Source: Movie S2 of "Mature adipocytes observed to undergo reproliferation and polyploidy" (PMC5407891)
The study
The authors use long-term phase-contrast imaging of live cells to follow lipid droplets and cell behaviour in cultured fat cells. They use mouse 3T3-L1 pre-adipocytes, induced to become adipocytes with insulin, dexamethasone and methylisobutylxanthine, and mouse primary adipocytes.

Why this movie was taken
It follows live, differentiated 3T3-L1 cells over many hours. There is no stain or fluorescent marker: the image is grey-scale phase contrast, in which lipid droplets stand out from other cell structures by their refractive index. Single panel, 10x/0.25 objective, 37 °C, 5% CO2. The paper gives one image every 2 min for 19 h; the printed clock (lower right) runs from 0 to about 18 h 58 min, and date and time are printed upper left. Red arrows with blue numbers 1# to 8# are drawn on the frames; the paper does not explain the numbering. The day of induction is not stated for this movie. No scale bar.

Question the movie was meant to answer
What do differentiated 3T3-L1 cells that contain lipid droplets do over about 19 h of live observation?

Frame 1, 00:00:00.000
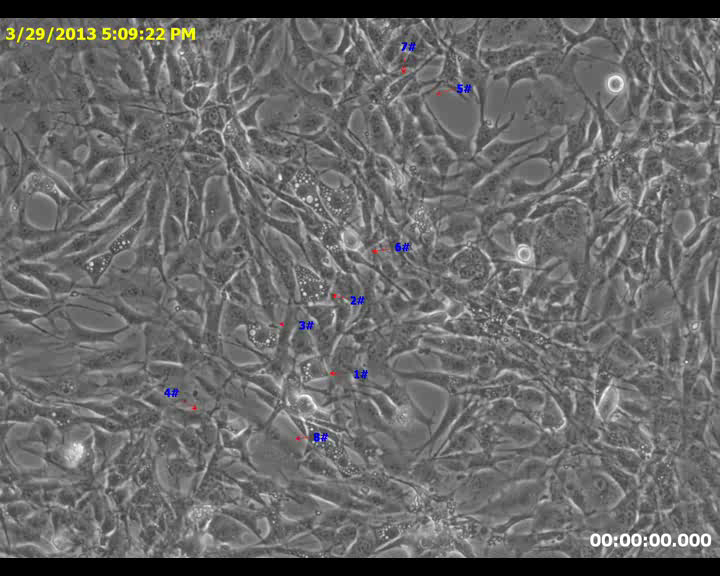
These 3T3-L1 cells are mouse fibroblast-like pre-adipocytes that have been pushed toward fat-cell fate. In this line, insulin, dexamethasone and methylisobutylxanthine are known to trigger a round or two of division, then C/EBPβ and δ switch on PPARγ and C/EBPα, which drive the lipid-making programme. Triglyceride made at the endoplasmic reticulum is stored in droplets, each wrapped in a phospholipid monolayer with coat proteins such as perilipin. Droplets grow by synthesis or fusion and shrink by lipolysis. Fat-filled adipocytes are generally considered post-mitotic, so long imaging can test whether droplet-bearing cells stay put and store fat, or also move, lose lipid, die or divide.

Differentiation is patchy here. A minority of cells, including those beside 1#, 2#, 3# and 8#, hold clusters of refractile droplets, while most neighbours remain spindle-shaped or spread with little visible lipid. The loaded cells carry many small droplets and a few larger ones, so they are multilocular and probably at an early or intermediate stage of fat storage. The cell by 3# packs droplets around a clearer area, probably its nucleus. A few rounded, bright cells, such as one below 1#, could be mitotic, dying or loosely attached; a single frame cannot separate these.

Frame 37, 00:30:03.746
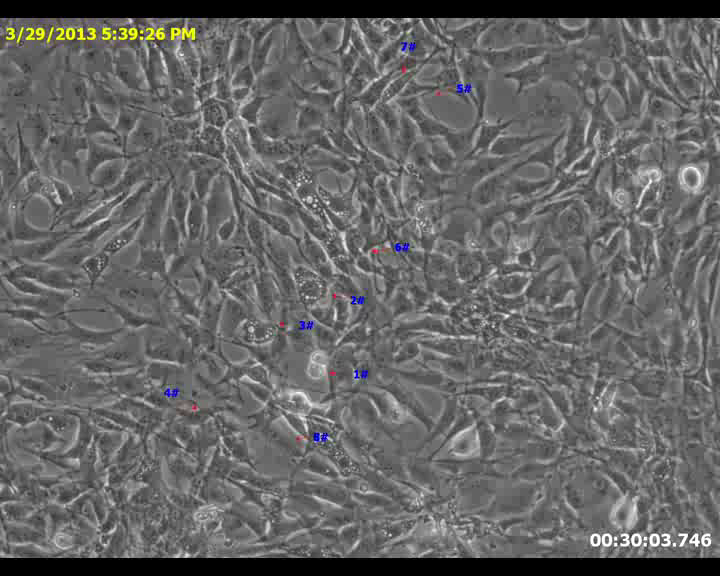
The droplet-bearing cell beside 1# appears to divide, so holding visible lipid has not taken this cell out of the cycle. It was attached and carried refractile droplets at the start, rounded up within about 6 minutes, stayed spherical to about 20 minutes, then elongated and pinched into two lobes by 26–30 minutes. Underneath, Cdk1–cyclin B probably loosened its adhesions and stiffened the actomyosin cortex, before a RhoA-driven contractile ring cleaved it. Its brightness hides how the droplets are shared.

Neighbours without obvious lipid are also dividing. Near the cell-free area right of 5#, a round cell became irregular and then flattened, as expected of mitotic exit; another rounded and became two-lobed, while a third rounded later. Several of the bright cells noted earlier therefore look mitotic, although the one below 1# remains unresolved. The droplet-filled cells by 2#, 3# and 8# stay spread and keep their lipid. Such frequent mitoses could reflect ongoing clonal expansion or proliferation of uncommitted cells.

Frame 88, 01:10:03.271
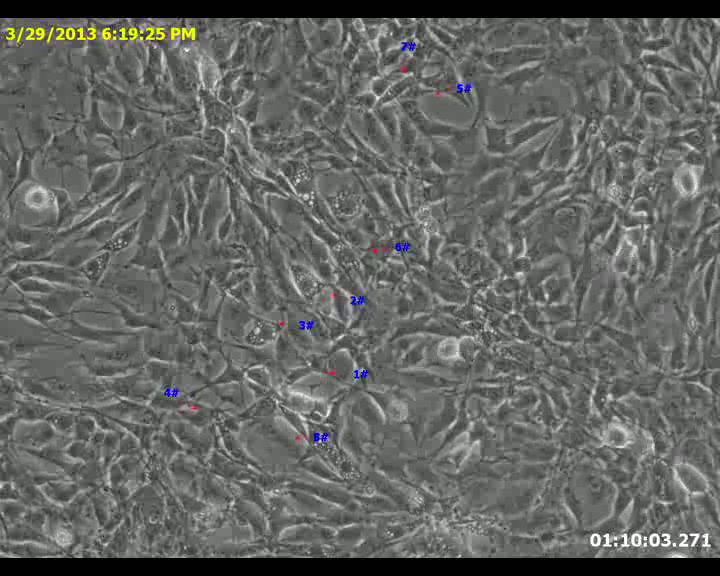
The lipid-bearing cell by 1# has finished its division, and its daughters take lipid with them. Its two lobes persist to about 38 minutes and flatten by 44; from about 48 the daughter nearer 2# is a compact dark body holding bright droplets, while the one nearer 8# draws out and shows only faint granules. The fat therefore outlasts mitosis, though the sharing looks uneven. Falling Cdk1 activity probably relaxes the rounded cortex and lets integrin adhesions re-form.

Division continues across the culture. The cell right of 8# rounds by 38 minutes, becomes two-lobed by 52–56 and is spread by 64. Another, below the pair of bright cells at the far right, is round by 44, splits around 64 and is elongating by 70. Mitosis thus takes roughly 20–30 minutes in these cells. New rounding near the left margin and right of 1# suggests unsynchronised entry, though those outcomes are not yet visible.

The bright cell below 1# stays attached and irregular without dividing, making mitosis unlikely. Droplet-filled cells by 2#, 3# and 8# keep their lipid, with only modest droplet rearrangement.

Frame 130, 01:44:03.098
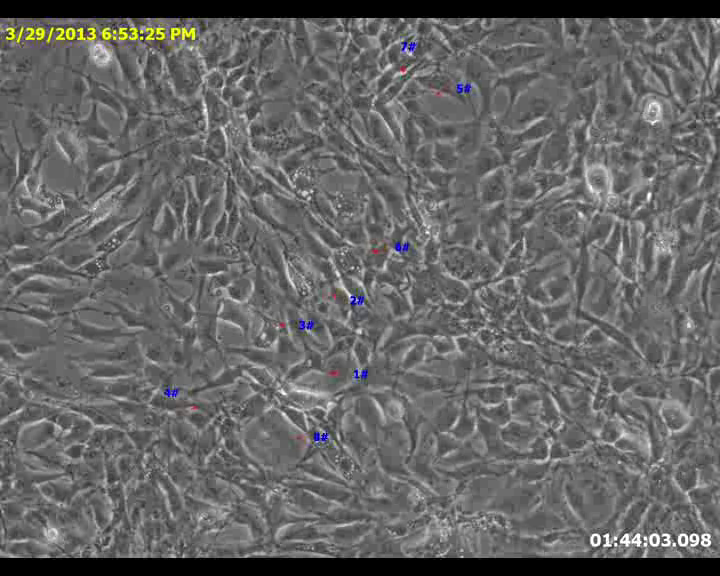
A second lipid-loaded cell has now probably divided, so the 1# cell looks less like an exception. The droplet-bearing cell left of 2#, spread to about 70 minutes, draws in by 72 and is spherical by 77. It appears partitioned into two unequal lobes by 86–91 and is flattening by 100. At 104 minutes refractile droplets are clear again at one end of the drawn-out remnant, so stored lipid persists through rounding rather than being consumed, though I cannot follow two separate daughters.

Cells without obvious lipid complete divisions too. The left-margin cell, round at 70 minutes, is two-lobed by 88–92 and flat by 100. Two cells toward the lower right also become two-lobed around 88 and then re-spread. All probably use the same exit sequence: Cdk1 inactivation, cytokinesis, then renewed adhesion. Fresh rounding at the upper left and upper right shows that entry remains staggered.

The cell by 3# keeps one large droplet and several small ones around its edge; these look less crisp, but that is more likely focus or movement than lipolysis. A granular bright cell at the right shows no clear cleavage and could be stressed or dying.

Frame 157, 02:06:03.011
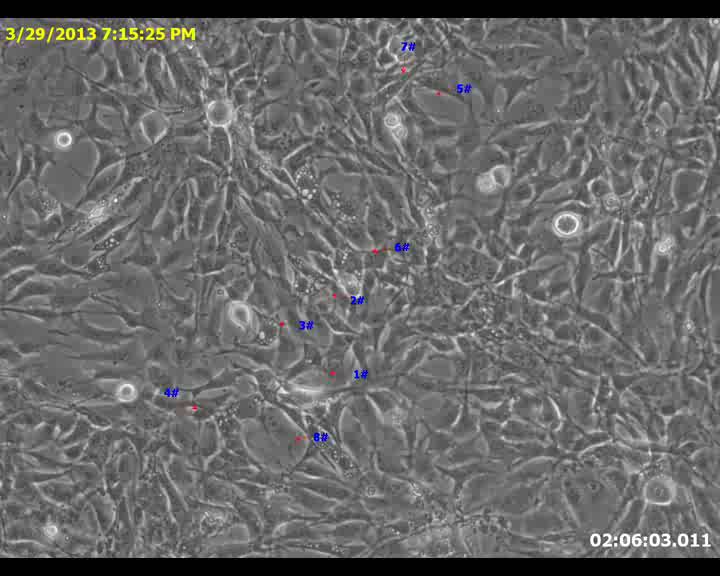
Mitotic entry has become denser, with several cells rounding within about 20 minutes. One below and right of 5# is spread at 104 minutes, round by 112–118 and two-lobed at 126, so it goes from visible rounding to cleavage in roughly 16 minutes. A cell below 7# follows the same course. Their larger neighbour starts rounding at about the same time but is still spherical, perhaps held by the spindle checkpoint until its chromosomes are attached. The two bright cells at the upper right at 104 minutes look cleaved by 112 and then flatten, confirming that this rounding was mitotic.

Further cells round at the upper left, left of 4# and at the lower right. This cluster may reflect partly synchronised clonal expansion, though chance is possible.

The cell left of 3# is also rounding. Its own interior shows no droplets; the lipid at its edge belongs to a separate, still-spread adipocyte pressed against it, with one large droplet and several small ones. Droplet clusters by 2# and 8# persist, with no clear sign of net lipolysis. The granular cell at the right still has not cleaved.

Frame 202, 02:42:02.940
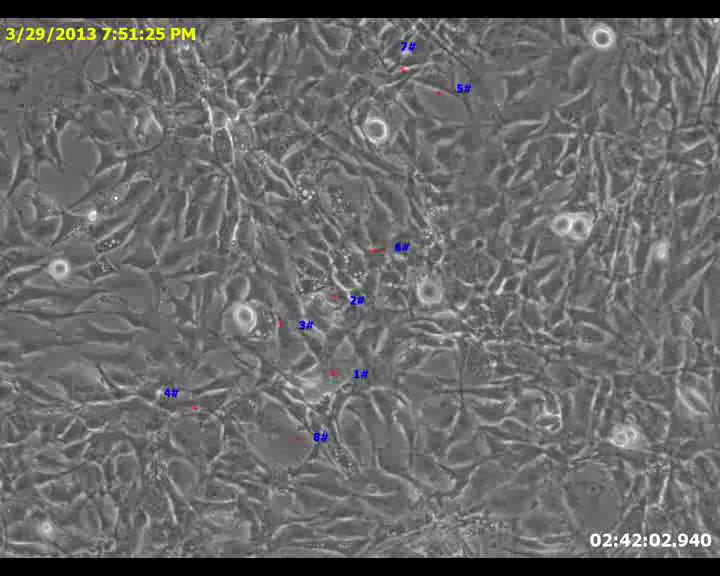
The culture keeps cycling, and the large round cell between 5# and the right margin has now cleaved. It stayed spherical to 142 minutes and was two-lobed by 150, roughly half an hour after rounding, so its delay was temporary, consistent with a spindle checkpoint eventually satisfied. The upper-left cell and the one left of 4# become two-lobed by 138 and flatten by 150; a lower-right cell is round at 150 and two-lobed at 162. New rounding below 5#, at the upper right, near the left margin and right of 2# makes tight synchrony less likely than continuous, staggered entry.

The cell left of 3# is still round after at least 36 minutes, longer than most divisions here. It may be held in metaphase, but stress remains possible. The adipocyte beside it stays spread with its droplets arranged around a clear area, so the rounding does not involve the lipid-bearing cell. Droplet clusters left of 2# and above 6# shift only slightly, giving no clear sign of net lipid loss. The granular cell at the right remains compact and uncleaved.

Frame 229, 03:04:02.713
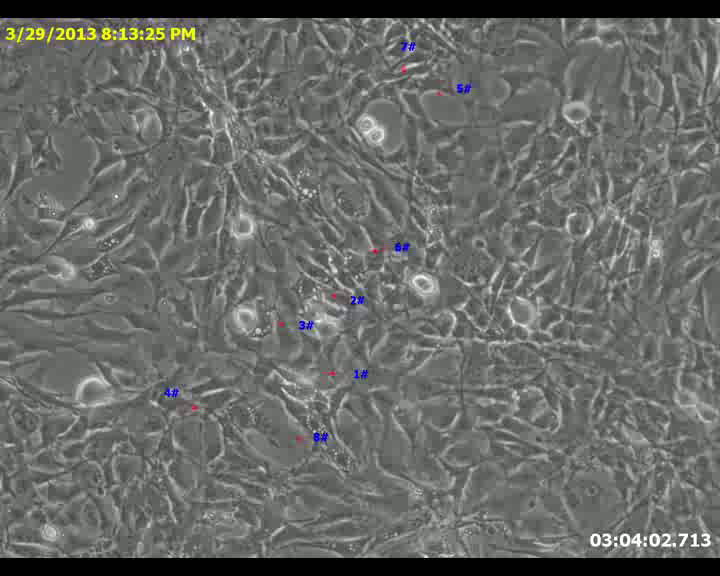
The culture keeps dividing in staggered fashion. The upper-right cell is two-lobed by 170 minutes and has flattened by 184, and the left-margin cell elongates and re-spreads over the same period. The round cell below 5# is still spherical at 176, elongates by 182 and is two-lobed at 184. This quick change after a long round phase fits abrupt anaphase onset, when APC/C probably triggers cyclin B and securin destruction. The cell right of 2# has just become oval, so it may be entering anaphase. New rounding above 3#, left of 4# and at the right shows that entry continues.

The cell left of 3# has now stayed rounded for about an hour without cleaving and looks more irregular, making mitotic arrest or stress more likely than ordinary mitosis. The granular cell at the right has become a small cluster of lumps, which favours death, possibly apoptotic fragmentation. Droplet clusters left of 2# and above 6# persist, with no clear net lipolysis.

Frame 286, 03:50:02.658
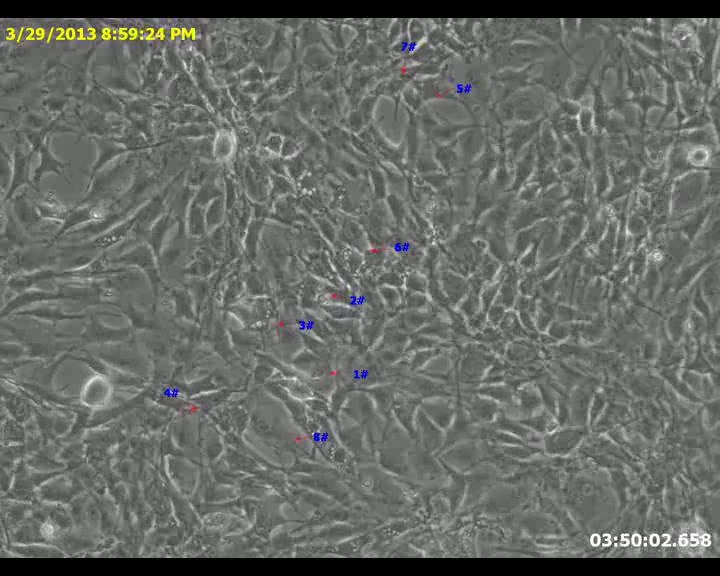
The cell left of 3# has escaped its long rounding. It stays round to about 198 minutes, then flattens from 206 and is spread by 222, with droplets still beside it. I see no clear cleavage, so it may have slipped out of mitosis undivided as cyclin B slowly fell, or split unseen; recovery weakens my earlier suggestion of lasting arrest or stress.

Ordinary divisions run faster. The cell above 3# cleaves by 190 minutes and is flat by 198. The cell right of 2# is two-lobed by 190, confirming the suspected anaphase, but needs until about 222 to re-spread, so re-adhesion varies more than cleavage. Above 6#, another cell is round at 206–214 and flat by 222, while a cell further up and left rounds by 206 and shows a partition by 222. Its neighbour and one at the right margin are now rounding.

The large cell left of 4# remains round after about 45 minutes, possibly checkpoint-delayed. Droplet clusters above 6# persist without clear net lipolysis.

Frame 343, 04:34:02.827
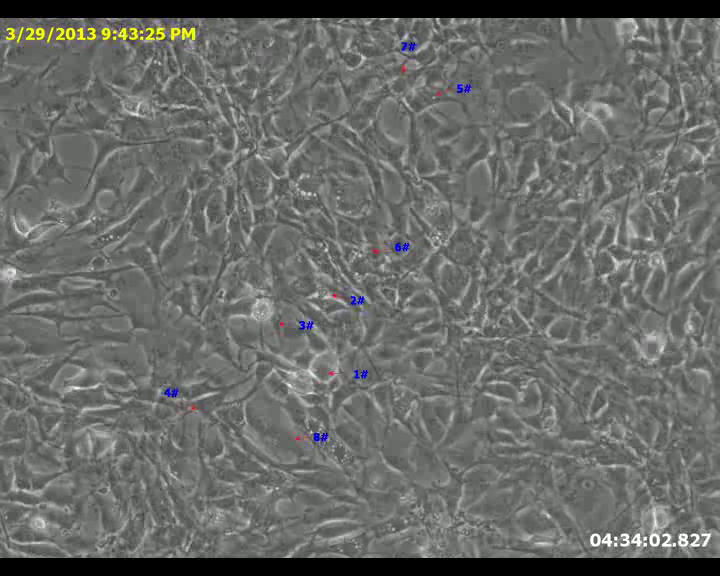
A third lipid-bearing cell is entering mitosis. Beside 3#, the spread adipocyte with its one large and several small droplets draws in abruptly between about 250 and 254 minutes and stays spherical to about 272. Its interior then looks granular, with bright droplets inside the rounded body by 274, so the lipid is its own and stays within it. It has not cleaved, and such fast rounding fits Cdk1-driven loss of adhesion better than slow stress.

Across the culture, divisions still overlap. At the right, one cell is cleaving by about 244 minutes and two more are two-lobed by 260; these three re-spread soon after. The upper-left, left-margin and lower-right cells, all round at 254–260, are two-lobed at 268, so the spindle checkpoint probably released each within the same few minutes. Similar entry times or chance could explain this cluster.

The large cell left of 4# loses its round shape from 244 and flattens by about 268 without clear cleavage, so slippage or an unseen division are both possible. New rounding appears by 1# and at the right. Droplets above 6# and by 8# persist.

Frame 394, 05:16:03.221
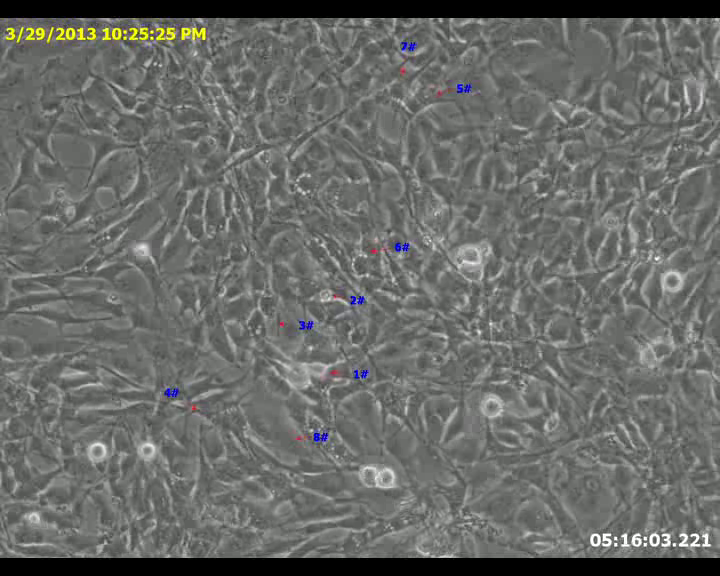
The lipid-bearing cell beside 3# divides and both daughters inherit droplets. Spherical until about 272 minutes, it is cleaved into two adjoining bodies by about 276–278 and these spread by 290. The daughter farther from 2# becomes a thin, tapered cell with the brightest droplets near its tip, while its sister settles beside it with smaller droplets around a clear area. Droplets seem to be parcelled out passively with the cytoplasm as the contractile ring closes, so the largest can go to only one cell. Storing visible fat has therefore not barred this cell from mitosis.

Elsewhere, cells without obvious lipid divide too. The cell by 1# is spherical at 282, two-lobed at 290 and flattening by 296. The cell below and right of 8# rounds from 296 to 302 and splits by 316, while one at the right stays round for at least 14 minutes, then cleaves by 302. One below 4# is still round after at least 34 minutes, perhaps waiting on spindle attachment.

Left of 6#, droplets form a ring by 308–316, probably around the nucleus; rearrangement or changed focus is likelier than new synthesis this quickly.

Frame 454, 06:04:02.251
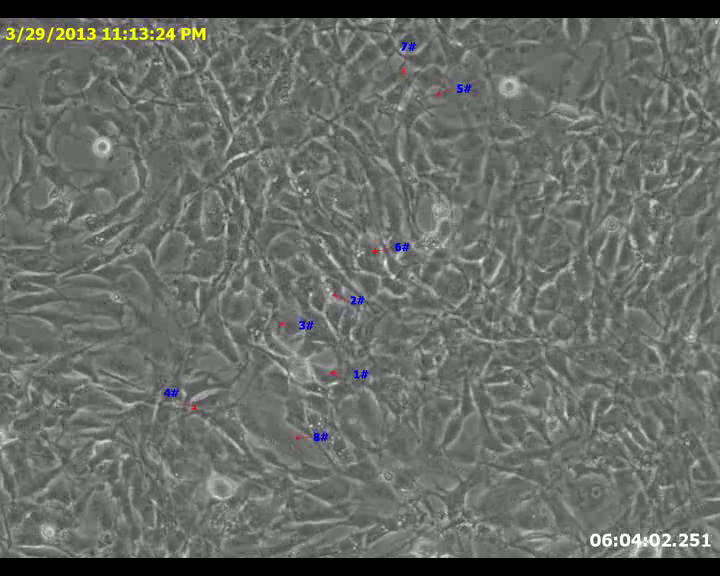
The culture completes a cluster of divisions, and fewer cells are now in mitosis. The pair below 8# flattens by 332 minutes, and the two rounded cells below 4#, one of them spherical for about 50 minutes, lose their round shape by then and spread by about 346, so that delay was temporary, though I cannot resolve their cleavage. Right of 6#, beside a droplet cluster, a cell is round by 332, two-lobed by 356 and re-spreading at 364; its interior is clear and the droplets stay in the neighbour next to it. A cell at the lower right also goes from round at 340 to two-lobed at 356. Falling Cdk1 activity probably lets the new daughters re-form adhesions within minutes.

Fresh rounding right of 5#, at the upper left and below 4# by 356 shows that entry has not stopped; the dip may be only chance.

The droplet ring left of 6# persists as an open arc around a clear area to the end of this interval. So stable an arrangement suggests droplets held around a nucleus rather than a passing focus effect. Droplets right of 6# and by 8# persist, so net lipolysis is not evident.

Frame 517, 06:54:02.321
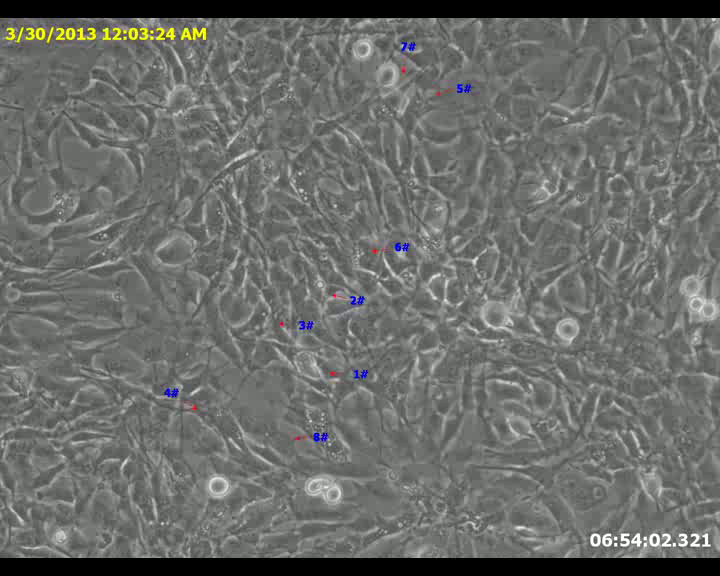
The culture re-enters mitosis, so the recent dip was brief and does not signal withdrawal from the cycle. The upper-left cell, round at 364 minutes, is two-lobed by 374 and flattens by about 398. At the upper right, a cell is round by 374, cleaves by 398 and re-spreads by 406. Below and right of 6#, another rounds by 388, is two-lobed at 406 and flat by 414. The cell below 8# and one at the right margin are two-lobed at 414, while new rounding appears by 7# and at the right. Separase probably cuts cohesin at each anaphase onset, letting sister chromosomes part before the contractile ring closes.

The cell below 4# stays round for about 58 minutes without cleaving, so mitotic delay is likely, though stress is possible. The dividing cells show no clear droplets. Clusters left of 6# and by 8# persist, giving no clear sign of net lipolysis; those left of 3# are harder to see, perhaps from movement or focus.

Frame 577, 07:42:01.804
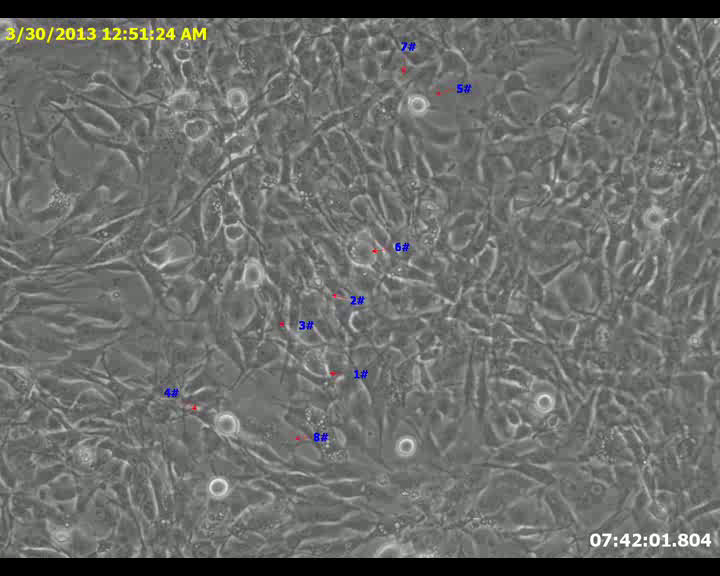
A fourth lipid-bearing cell may be preparing to divide. The cell just left of 6#, spread at 454 minutes, has a rounded outline at 462 with refractile droplets inside its edge. Early cortical contraction under Cdk1–cyclin B would fit, but cleavage has not occurred. Right of 1#, another cell is round by 422, granular at 438, apparently partitioned at 446 and flat by 454. Those granules could be lipid, though a neighbour's droplets or blebs remain possible.

Elsewhere, mitosis continues. The large cell upper left of 3# contracts from 422, stays spherical to 446 and is two-lobed at 454. The pair below 8# spreads by 430. New rounding below 5#, right of 4#, right of 8# and at the upper left shows another overlapping wave of entry.

The cell below 4# has now stayed round for at least 106 minutes without cleaving, making prolonged arrest, stress or detachment likelier than brief checkpoint delay. The droplet clusters by 8# remain, with no clear net lipolysis.

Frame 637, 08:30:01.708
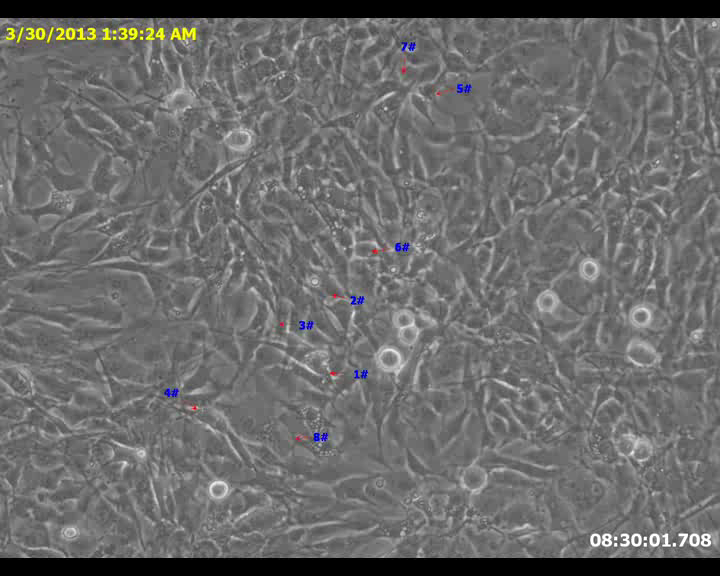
The lipid-bearing cell just left of 6# divides and keeps its fat. It is round from about 462 to 478 minutes, granular by 483, and crossed by a bright straight boundary by 485. The two halves flatten on either side of this boundary by 494. The daughter farther from 6# carries most of the visible droplets; its sister shows granules at first and few clear droplets later, so cytokinesis probably shared the store unequally.

The last wave of entry has finished. The cells right of 4# and at the right cleave by 470, and the one right of 8# by 478; all three flatten within about 8–16 minutes, as falling Cdk1 activity would allow. A denser wave follows: right of 1# and across the right side, several cells spread at 494 are spherical by 510, probably as their cortices stiffen. A touching pair there could be daughters or two rounding neighbours. At the lower right, a cell beside a droplet cluster, round at 494–502, is two-lobed at 510; ownership of those droplets is unclear.

The cell below 4# has now been round for about 154 minutes, so arrest or detachment remains likelier. Droplets by 8# persist.

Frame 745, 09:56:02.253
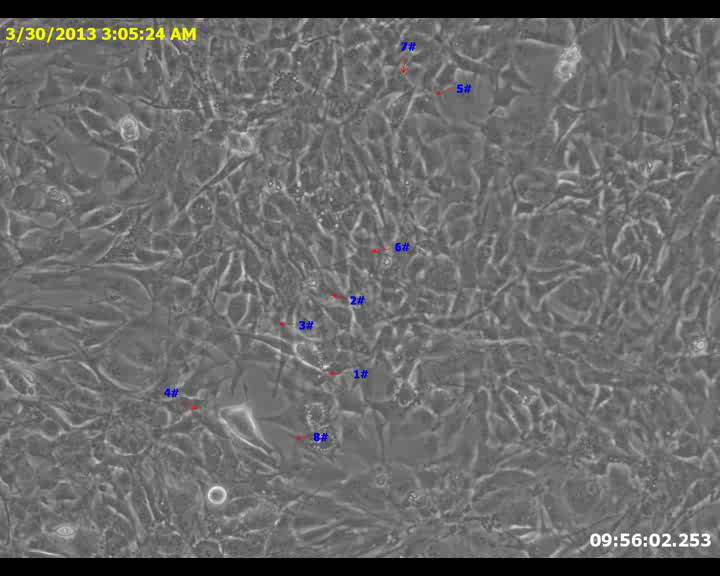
The dense mitotic wave completes, and another lipid-bearing cell probably divides. On the right side, most cells that were spherical at 510 minutes are cleaved by 524, the remaining one near the right is two-lobed by 538, and the group is flat by 554, consistent with Cdk1 inactivation and renewed adhesion. The touching pair right of 1# flattens as its larger neighbour divides, so they were probably daughters.

Below and right of 1#, a cell rounds by 568, with droplets at its edge. A bright partition crosses it by about 578 and is still there at 584, as expected of two daughters flattening against each other, and by 596 droplets ring a clear area beside it, probably a nucleus. Stored fat evidently survives, though I cannot tell how it was shared. Droplets above 8# also form a clearer ring, suggesting perinuclear rearrangement rather than net lipolysis.

At the upper right, a cell spherical to about 591 elongates and becomes two-lobed by 596, which fits cytokinesis better than blebbing death. Between 4# and 8#, a cell has pulled into a thick angular body, perhaps retracting before mitosis. The cell below 4# remains round after about 240 minutes, strengthening arrest or detachment.

